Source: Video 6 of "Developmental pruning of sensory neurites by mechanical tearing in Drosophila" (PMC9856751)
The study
Class IV dendritic arborization (c4da) neurons, sensory neurons of the Drosophila body wall, lose their larval dendrites during metamorphosis while the cell itself survives. The authors film these neurons in early pupae and ask how the dendrites are removed, and whether movements of the surrounding tissue matter.

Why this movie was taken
It follows one c4da neuron in an E74 DL-1/v4 mutant, to be compared with a heterozygous control. E74 is a transcription factor needed for pupal ecdysis. The neuron carries the membrane marker CD8::GFP (ppk-GAL4), shown here as dark signal on a light background. The red line is the tracked path of the cell body, drawn in full from the first frame; the magenta circle is not explained in the caption but seems to mark the current tracked position. Spinning disk imaging at 25°C, one frame every 5 min, clock 0 to 670 min (about 0 to 11 h after puparium formation). Focus was readjusted every 1 to 2 h. Scale not given.

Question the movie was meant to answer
How does the position of the neuron's cell body change over time in this mutant?

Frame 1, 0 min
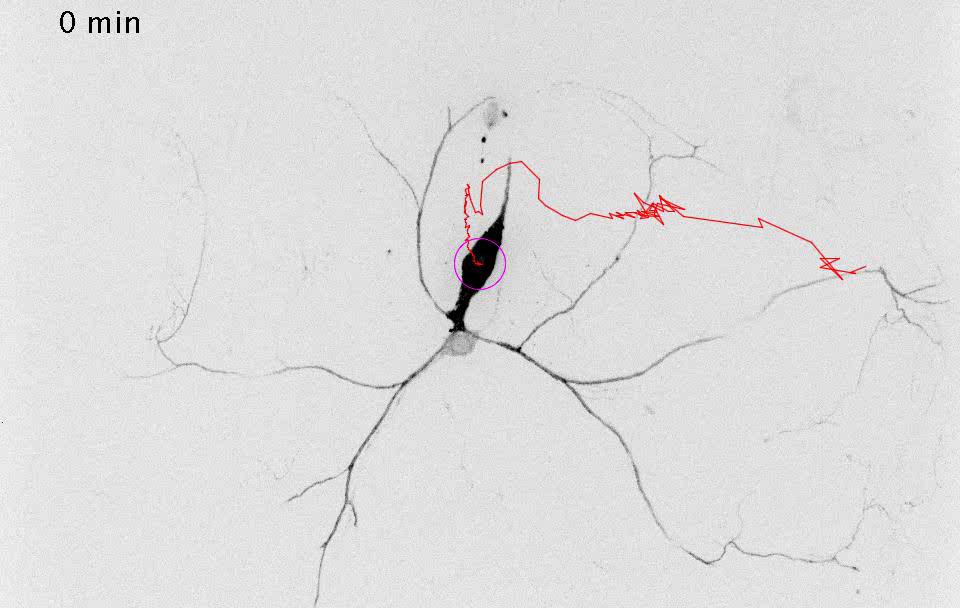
This class IV neuron is a body-wall sensory cell whose dendrites normally spread in a thin sheet beneath the epidermis and detect noxious stimuli, while its axon carries the signal to the central nervous system. At puparium formation, ecdysone starts a remodelling programme: in wild type, local cytoskeletal breakdown thins the proximal dendrites, which are then severed and cleared over several hours, while the soma and axon survive. The body wall is also moved by muscle contractions and, later, by pupal ecdysis. Because the soma is anchored in that tissue, its position can report tissue motion, and losing E74 tests how much of this depends on the ecdysis programme.

At 0 min the neuron still has its larval architecture. CD8::GFP marks an intensely labelled, elongated soma, and long primary dendrites run unbroken from its base into side branches, so none of the main branches has visibly been severed. Finer branches look faint and patchy, perhaps because they lie out of focus. The tapering process at the other end could be the axon or a dendrite, and the pale round body at the base is probably a weakly labelled neighbouring cell. The tracked path lies ahead in time, so no movement has been shown yet.

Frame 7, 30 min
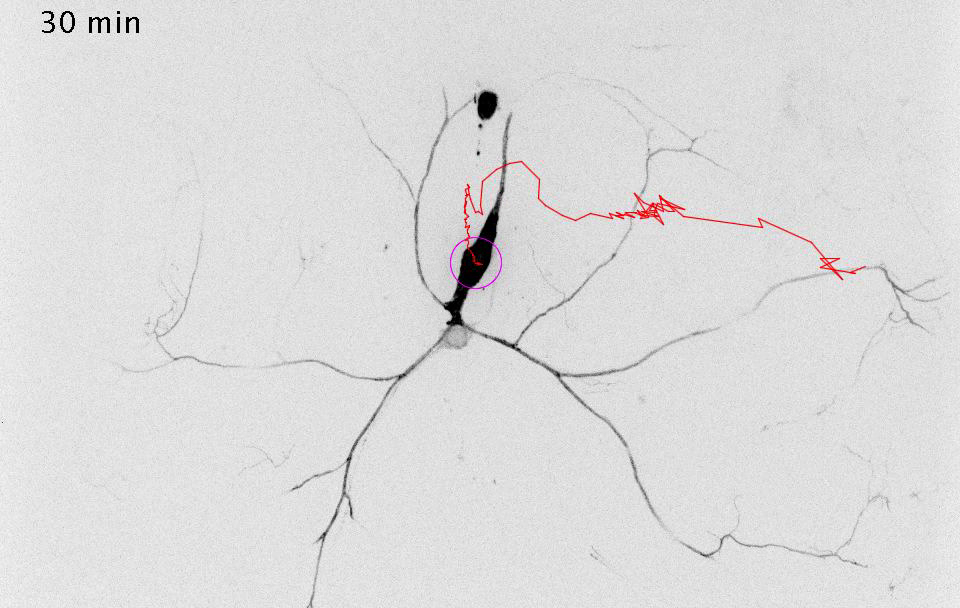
The neuron is still in the quiet phase before pruning: over these 30 minutes the soma stays almost in place and no dendrite has visibly been cut. The distal branches below and beside the soma faded from view between 5 and 20 min, then returned with the same branch points and continuous shafts, so this was a change of focal plane, not loss. In wild type, severing usually comes hours after puparium formation, so intact arbors now say little about the mutation.

The soma's slight shift is shared by the pale neighbouring cell and nearby branch points, as expected if the neuron is carried by its tissue, probably by small relaxation or muscle activity rather than crawling.

When the lower dendrites were lost, the tapering process could be followed farther. It therefore lies at another depth, which fits an axon leaving the dendritic sheet, though a tilted body wall would do the same. The strongly labelled body beyond it, whose brightness varies with focus, is unidentified.

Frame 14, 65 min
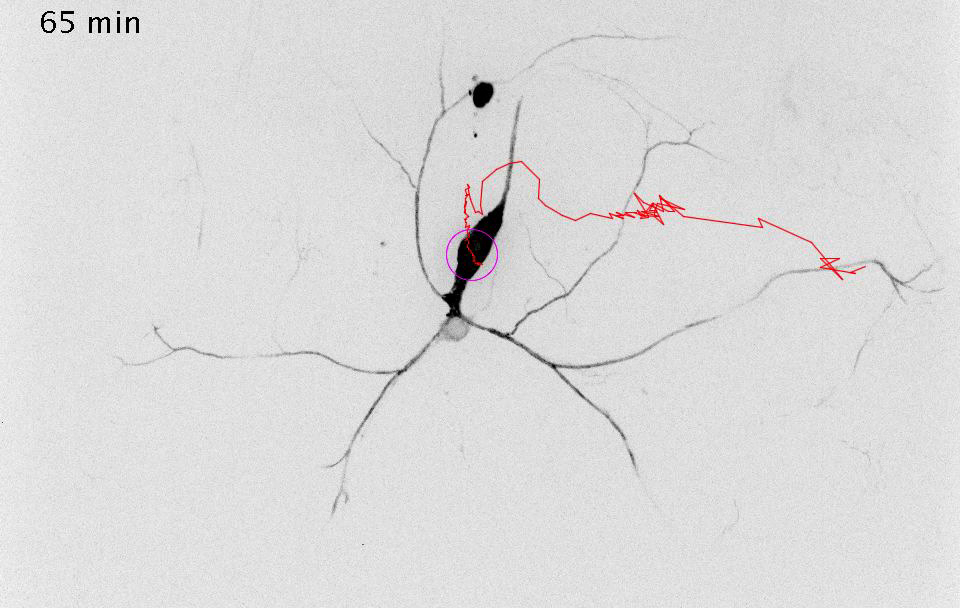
The neuron is still being carried slowly by its tissue, with no sign that pruning has started. Over 35 min the soma creeps a small distance toward its tapering-process end, mostly in small steps. The pale neighbouring cell, the proximal branch points and the strongly labelled body move roughly the same way, which fits drift of the body wall, or of the whole animal, better than migration of the neuron.

The lower dendrites fade progressively toward their tips, at one point leaving a distal stretch visible beyond a faint gap. Their proximal shafts stay smooth and attached, whereas wild-type pruning usually thins and severs dendrites near the soma. A dendrite on the opposite side became clearer from 35 min, so different depths are probably passing through the focal plane, although distal loss cannot be excluded until refocusing.

That reciprocal change favours a tilted or curved body wall and weakens my earlier use of depth to identify the tapering process as an axon.

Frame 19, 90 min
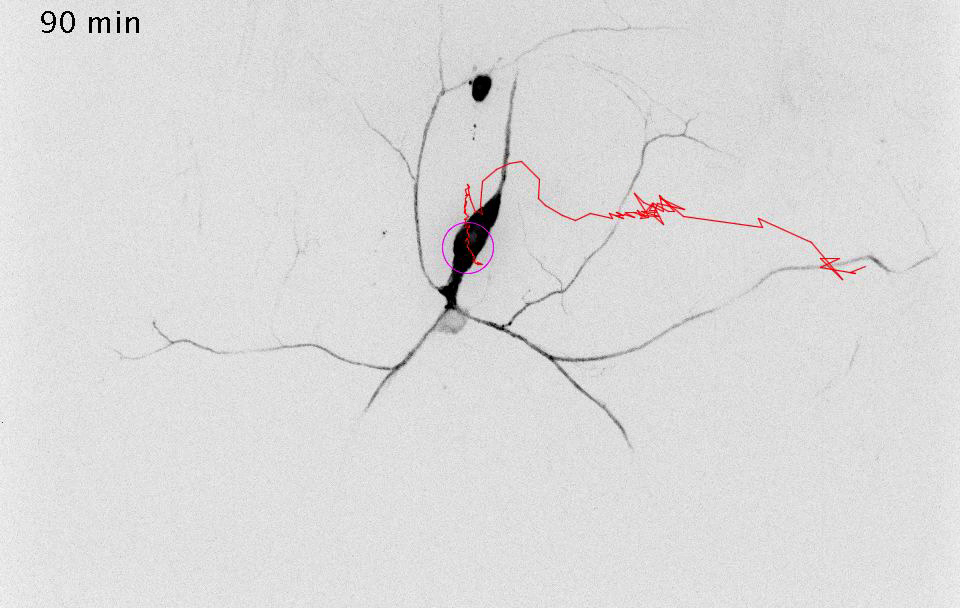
The neuron still has no visible severing, and its soma continues to creep slowly toward the tapering-process end. Proximal and distal branch points, the pale neighbouring cell and the strongly labelled body shift by nearly the same small amount, so the arbor keeps its geometry and is carried along rather than stretched. That argues further against migration and for slow movement of the body wall or the whole animal. No sudden jump resembling a strong muscle contraction appears at this sampling rate.

Tissue depth is probably changing too. The lower dendrites and a far side fork fade further, mostly by 75 min, while the tapering process and an upper side branch can be followed farther. The paler spot inside the soma becomes slightly clearer, probably the nucleus, which excludes most CD8::GFP, as a different level comes into section. The remaining primary shafts stay smooth and attached, so focal shift explains the fading better than pruning, although distal loss still awaits a refocus test.

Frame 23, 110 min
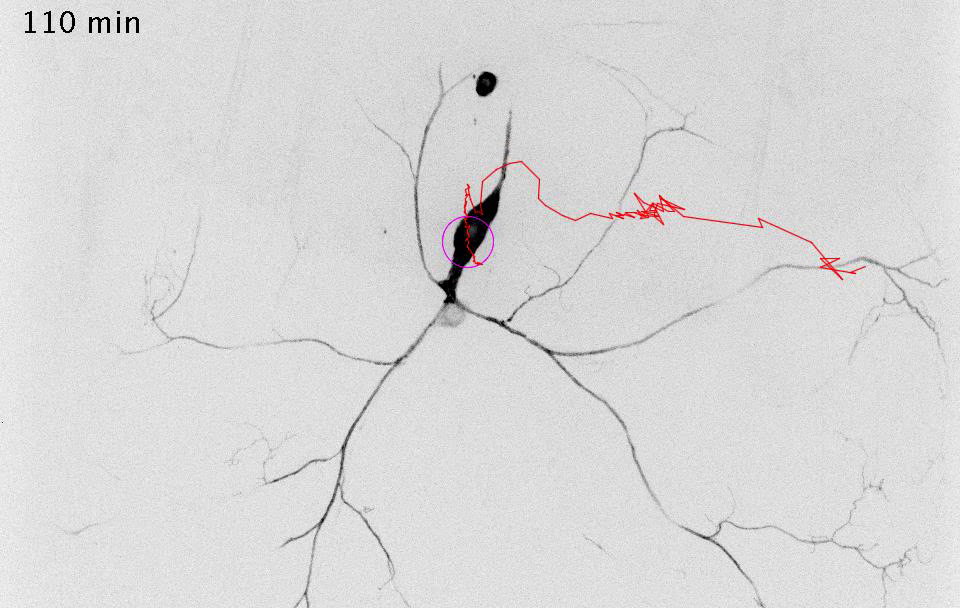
The neuron still has its larval arbor almost two hours into pupariation, and the refocus test has now come out against distal loss. Between 90 and 95 min the lower dendrites return in a single step, as continuous shafts running from near the soma to branched, fine terminals, and they stay visible through 110 min. Dendrites could not regrow that far in 5 min, so the earlier fading was a change of focal plane. The opposite end responds reciprocally, with the tapering process and an upper branch now visible for less of their length, as expected if the body wall is tilted or curved.

The soma keeps creeping toward the tapering-process end, and the pale neighbour, proximal branch points and strongly labelled body move with it. The tissue is therefore still probably carrying the neuron slowly, without any abrupt displacement. The strongly labelled body now shows a paler interior, which would fit a cell with a nucleus, though its identity remains uncertain.

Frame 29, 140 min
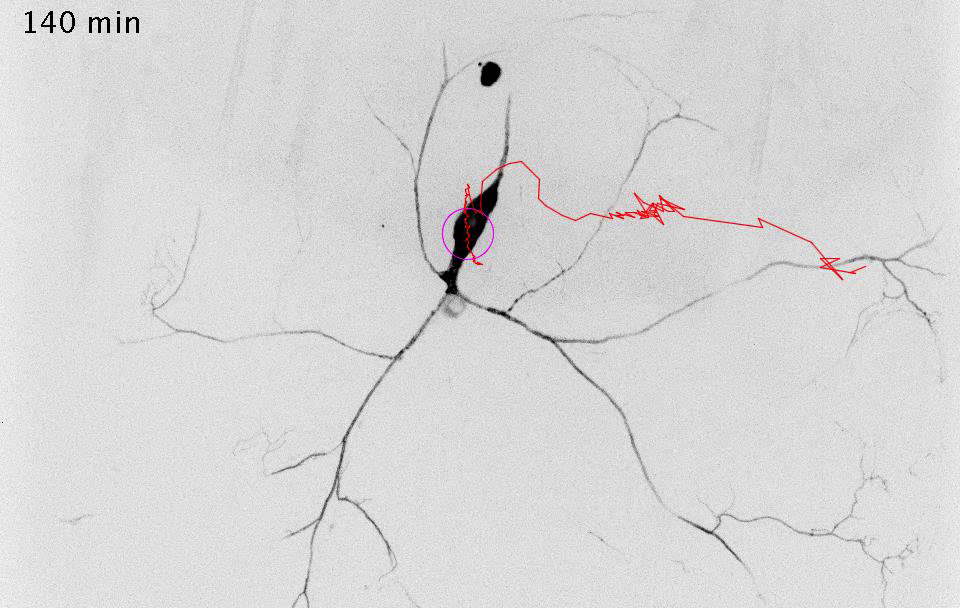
The neuron is still being carried in place, with its main arbor intact at 2 h 20 min, well before wild-type severing usually begins. Over these 30 minutes the soma creeps slightly farther toward the tapering-process end. The soma base, pale neighbour, proximal branch points and strongly labelled body shift almost in step, so the slow drift still looks like motion of the body wall or whole animal rather than migration or strong stretching.

The primary dendrites remain smooth and attached at the soma. The one candidate for change is a thin side twig near the soma, whose curled tip becomes harder to see and ends as a short spur. That could be retraction of a fine terminal, but the strongly labelled body also loses its paler interior and the far lower dendrites dim, so another gradual focal shift is the safer reading. The pale neighbour now shows a clearer rim around a lighter centre, which fits a cell sectioned at a different level.

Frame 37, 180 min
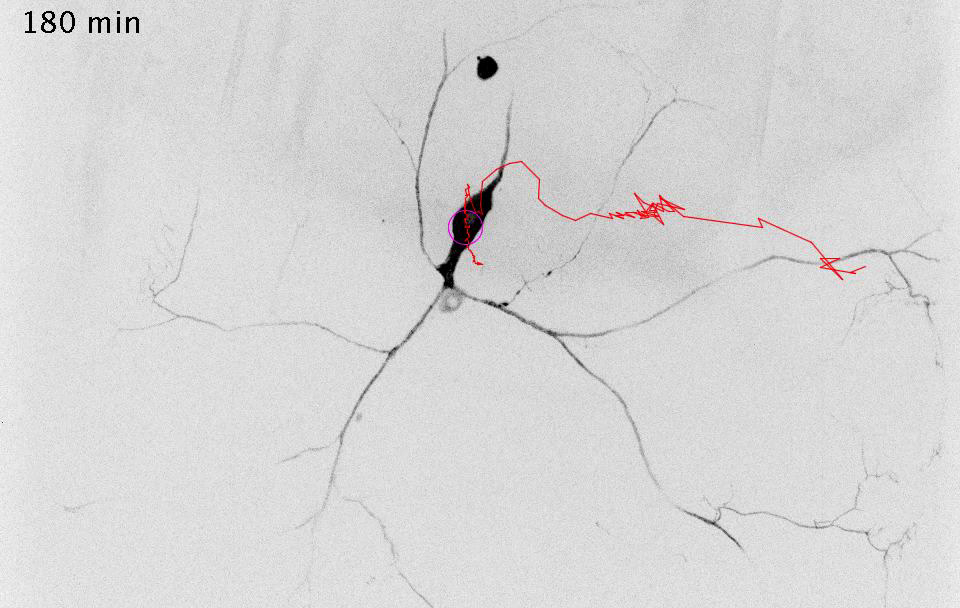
The neuron may be showing its first local dendrite remodelling, in one thin side branch rather than at the bases of the primary dendrites. This branch, which rises from a primary dendrite near the soma, was fairly even at 140 min. By 175 to 180 min CD8::GFP gathers in a few distinct beads with faint stretches between them. In wild type, swelling and thinning can precede severing as the cytoskeleton breaks down locally, so this could be early pruning. Focal change could exaggerate the contrast, and no gap is convincing yet.

The large primary dendrites remain attached and smooth at the soma. The lower dendrites on one side fade mostly between 165 and 175 min, while an arc near the strongly labelled body becomes clearer. That reciprocity again favours tissue tilt over distal loss.

The soma and its neighbours still creep together by a small amount toward the tapering-process end, so the neuron is still being carried slowly by its surroundings.

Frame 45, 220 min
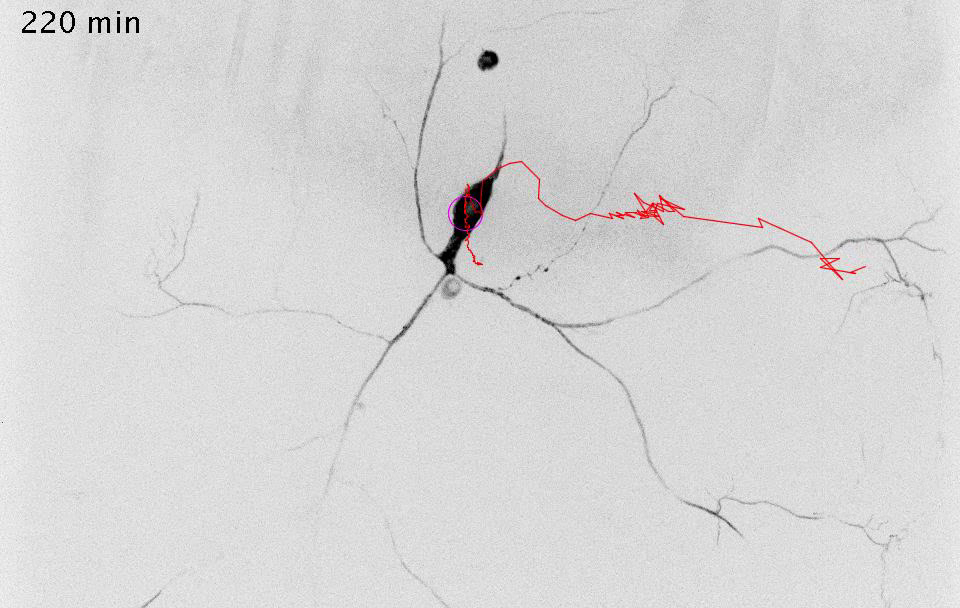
The thin side branch near the soma is still remodelling, and the persistence of its beads for 40 minutes makes early dendrite breakdown more likely than focal change. The CD8::GFP clump at its origin breaks up, and by 220 min several small swellings lie farther along it, joined by barely visible stretches. Local cytoskeletal loss probably lets membrane gather into these swellings, but a clean cut is still not resolvable. The same branch looks more kinked toward its tip, perhaps because it is losing tension.

The primary dendrites remain attached at the soma. Those leading to the lower arbor look slightly more uneven, which could be early thinning but is too subtle to call.

The soma creeps on toward the tapering-process end, somewhat faster than its average so far. The strongly labelled body and the far lower branch points seem to move less than the soma and pale neighbour, so the tissue may now be deforming slightly as well as carrying the neuron.

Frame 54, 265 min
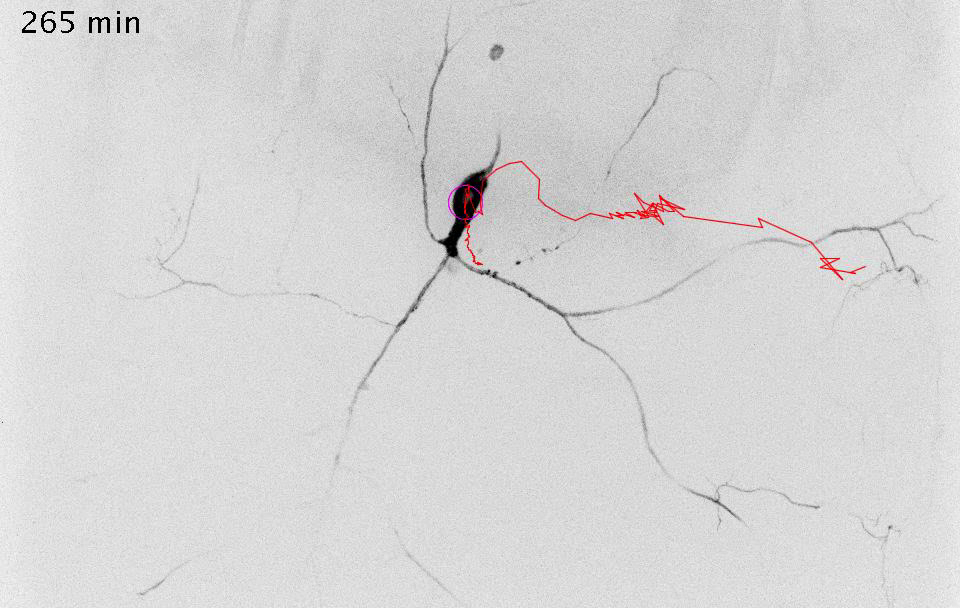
The thin side branch near the soma now appears to be severing, so pruning has probably begun in this fine dendrite at about 4 h. At 220 min a fine link still ran from its beads toward the primary dendrite, and a faint trace lasted to about 235 min. From 240 min the nearest bead sits apart from its parent, and by 260 to 265 min a second gap separates the beads from the outer shaft. Local cytoskeletal loss probably left weak points that broke. CD8::GFP also clumps on the parent near the branch's origin from 250 min, perhaps membrane gathering at the stump. The large primary dendrites stay attached but look more uneven, which could be early thinning.

The soma and branch points keep moving toward the tapering-process end, including the far lower ones, which weakens my suggestion that these lagged. The soma also looks shorter, perhaps by rounding up or tilting. Because the pale neighbour and strongly labelled body fade together, a depth shift is likely and could widen the apparent gaps.

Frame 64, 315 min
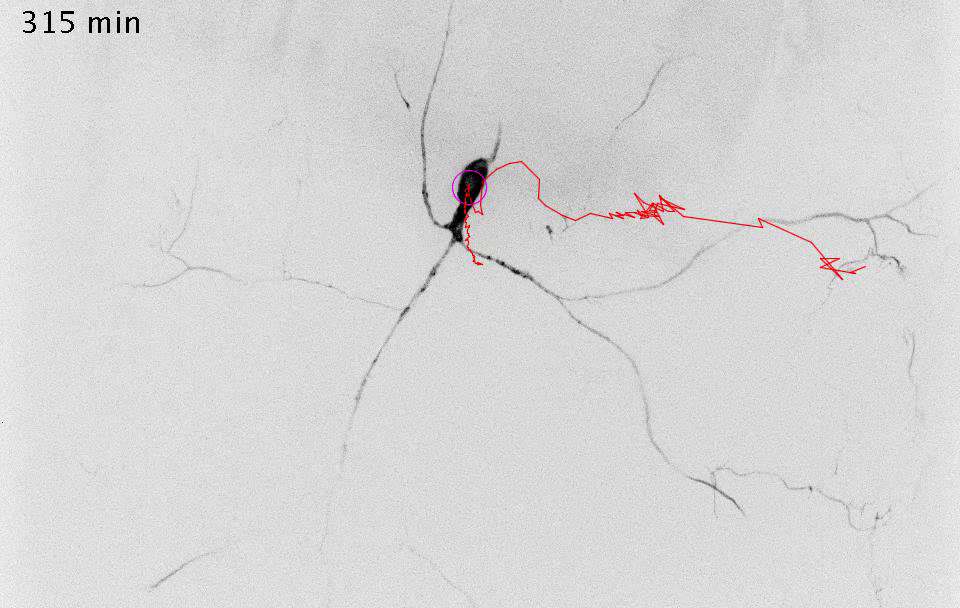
The severed side branch has now collapsed, which supports the earlier reading that it was cut and makes a focal gap unlikely. Until about 290 min its CD8::GFP beads still form a loose row. By 300 to 305 min they curl together, and at 315 min only a compact clump and a few wisps remain. The innermost bead moves away from its parent by more than the tissue drift explains, so the fragment has probably recoiled outward and broken down, now free of its anchor. Neighbouring epidermal cells engulf such debris in wild type, but they are unlabelled here.

The large primary dendrites remain attached, but CD8::GFP now gathers in elongated swellings along the two lower proximal shafts, and these persist across frames. That fits early cytoskeletal weakening near the soma. A thin dendrite beside the upper shaft also carries a bead.

The soma and main forks keep drifting slowly together toward the tapering-process end, so the tissue still carries the neuron. The strongly labelled body disappears by 300 min, probably by leaving focus.

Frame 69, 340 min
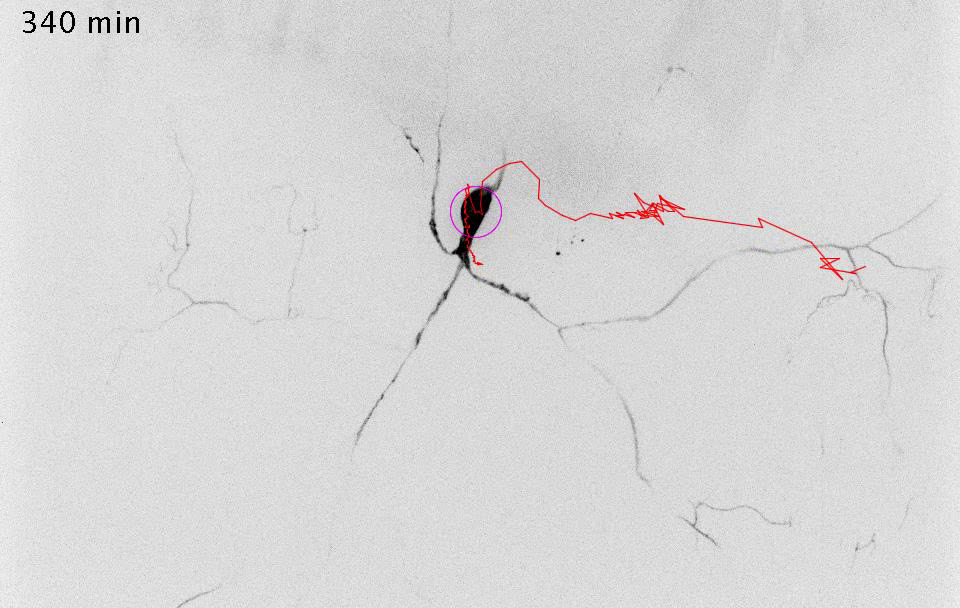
The body wall has reversed direction and is speeding up, so the slow drift that dominated the first five hours has given way to a different phase of tissue movement. The soma barely shifts until 325 min, then retraces its path away from the tapering-process end in growing steps to 340 min. Branch points on both sides go the same way, some farther than the soma, and the far lower arbor also moves inward. The tissue is therefore probably deforming as it carries the neuron, perhaps through contraction or internal pressure change; one reversal cannot show whether this is ecdysis-related.

The proximal dendrites keep weakening. CD8::GFP swellings on one lower shaft now end abruptly at a thin, faint link to its fork, and the thin dendrite beside the upper shaft breaks into beads. One branch beyond the fork also loses its visible connection at 340 min, but a depth change could explain that, since the soma's pale centre disappears too. The severed side branch has shrunk to a few compact puncta, consistent with continued fragmentation.

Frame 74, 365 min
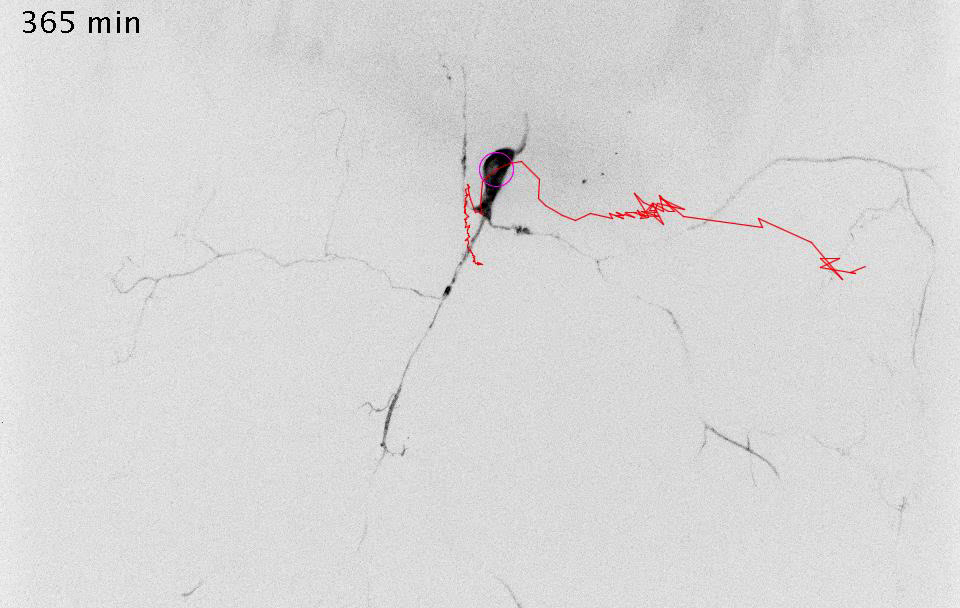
The body wall pauses until 350 min, then carries the neuron back toward its tapering-process end. This is its fastest movement yet, mostly between 355 and 365 min. Dendrites on both sides and the debris puncta travel the same way, so the tissue is moving rather than the neuron crawling. The far arbor on the severed-branch side moves about twice as far as the soma and its proximal fork swings around the soma, so the tissue is also shearing or stretching. Muscle contraction or internal pressure could drive this. My earlier reversal was therefore brief, not a lasting new direction.

A side branch on the opposite side comes into view, still joined to its parent at a large CD8::GFP bead. The branch beyond the fork also reconnects visibly by 355 to 360 min, so its gap at 340 min was focal. By 365 min the neighbouring proximal swelling has condensed into a clump with a faint link beyond, consistent with further weakening. The fork's long outer branch also fades there, but the soma's returning pale centre shows a depth change, so severing remains unproven.

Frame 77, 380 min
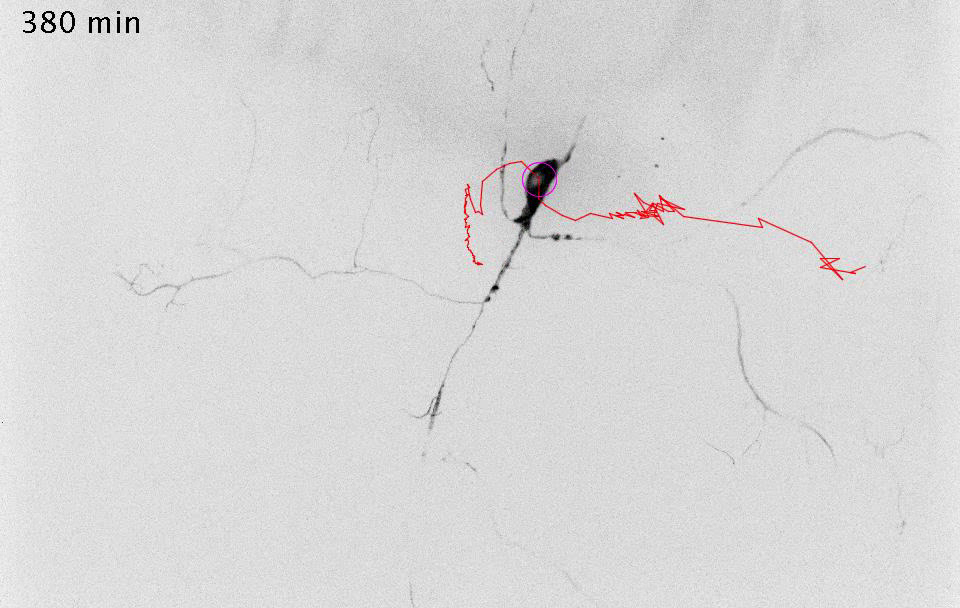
The body wall is now turning, carrying the neuron sideways toward the severed-branch side and stretching the tissue as it goes. The soma moves in similar steps until 375 min. By 380 min it makes a larger step that also heads back from the tapering-process end, so that direction was short-lived too. Displacement is graded across the arbor: the far tips opposite the severed branch move less than half as far as the soma, while the dendrite beyond the severed-branch side moves farther than it. Crawling would not produce that gradient. In wild type, pupal ecdysis with head eversion comes near 12 h (PMC8331185), so this is probably an earlier movement driven by muscle or internal pressure.

The long dendrite facing the slow side is pulled longer and straighter yet stays joined to its parent, so this strain has not snapped it. The large CD8::GFP bead now sits nearer the soma than that junction, where a second bead appears. Beside the soma, the clumped swelling resolves into separate beads with only a faint shaft beyond. Weakening continues, but a complete cut remains unproven.

